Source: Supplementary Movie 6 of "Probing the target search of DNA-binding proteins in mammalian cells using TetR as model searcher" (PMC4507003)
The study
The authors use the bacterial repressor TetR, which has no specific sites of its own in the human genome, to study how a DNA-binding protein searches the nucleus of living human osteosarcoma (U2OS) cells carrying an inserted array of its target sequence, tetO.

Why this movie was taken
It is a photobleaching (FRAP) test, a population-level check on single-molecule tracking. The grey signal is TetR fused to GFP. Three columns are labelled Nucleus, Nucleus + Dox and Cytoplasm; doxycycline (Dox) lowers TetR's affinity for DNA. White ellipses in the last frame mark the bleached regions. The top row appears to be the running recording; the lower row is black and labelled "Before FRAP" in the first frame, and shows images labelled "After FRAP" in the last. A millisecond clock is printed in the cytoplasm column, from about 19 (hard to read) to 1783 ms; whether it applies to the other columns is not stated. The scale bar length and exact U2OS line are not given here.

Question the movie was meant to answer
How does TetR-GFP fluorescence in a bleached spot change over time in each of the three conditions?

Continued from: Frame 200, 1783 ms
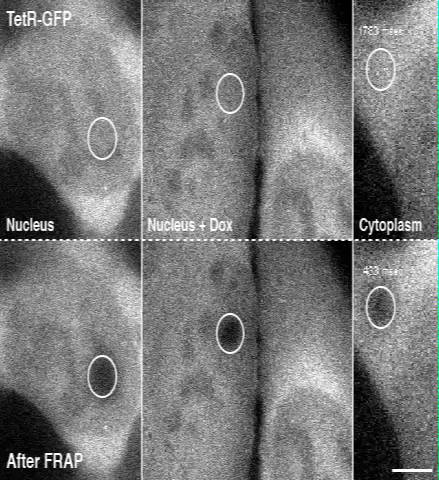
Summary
TetR-GFP moves through these U2OS cells and, in the nucleus, probably alternates between diffusion and brief nonspecific contacts with DNA. Before bleaching (printed clock 19 to 379 ms) it was spread through nucleus and cytoplasm, and exchange was hidden because fluxes balanced. A saturating flash then marked the bleach, which darkened GFP locally without removing the protein. In the first image afterwards (433 ms) the untreated nucleus, the doxycycline-treated nucleus and the cytoplasm kept about 37%, 33% and 43% of their signal. By about 600 ms they had regained 56%, 66% and 71%, by 901 ms 70%, 79% and 84%, and by 1189 ms 77%, 85% and 88%. The cytoplasmic spot matched its surroundings by about 1330 ms. The untreated nucleus kept filling, to 84% at 1765 ms and about 89% near 2 s after the bleach, then levelled. The cytoplasmic recording stops at 1783 ms; the nuclear ones continue, to about 3.2 s after the retained image if they share its frame interval. As the untreated spot filled, the nucleoplasm two to three radii away dimmed, so bleached TetR spread outward. Most TetR is therefore mobile, with no large long-lived bound pool.

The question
Fluorescence returns in all three conditions, at different speeds. Half of the recoverable signal came back in about 0.13-0.15 s in the cytoplasm and with doxycycline, and in about 0.25-0.3 s in the untreated nucleus, which also had the longest tail. Bleach depths were similar enough not to explain this. Labels 214 to 444 ms show the main differences, labels 586 to 1154 ms the slow approach in the untreated nucleus, and labels 1225 to 1783 ms a near-steady state, with both nuclear spots at about 89-92% of their pre-bleach signal and within a few percent of their surroundings. The order fits DNA contacts slowing TetR and doxycycline weakening them. Diffusion at a single effective rate, about twice as high with doxycycline, reproduces the nuclear curves, so a slowly released pool is not required, though a small one is possible. The limits are one cell per condition, a clock printed only on the cytoplasm, unconfirmed equal magnification, and a treated spot whose nuclear position rests mainly on its label.

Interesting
Dim domains exclude TetR persistently, in the untreated nucleus, in the doxycycline-treated cell and in the clearly outlined nucleus beside it. Nucleoli are likely: in another movie of this study, phase-dark nucleoli are about 13% dimmer in TetR-GFP, with doxycycline present. I am fairly confident for the outlined nuclei, less so for the bleached treated cell. Co-imaging a nucleolar marker, a DNA stain and inert GFP of similar size would test this.

TetR is not enriched in nuclei; in the untreated cell the perinuclear cytoplasm is brighter by over a third. Weak nonspecific binding with slow pore passage could explain this, but so could cell thickness. I am confident of the pattern and unsure of the cause. Ratio imaging against a volume marker, with and without doxycycline or an added nuclear import signal, would help.

A compact bright focus just inside the rim of the untreated nucleus is present before bleaching and still there at the end, about 1.3 times as bright as the nucleoplasm beside it. It could be a tetO array, which appears as a single focus in the study's other movies, or an aggregate or autofluorescent vesicle; my confidence is moderate at best. A LacI marker for the array, loss of the focus within seconds of adding doxycycline, and bleaching the focus itself would distinguish these.

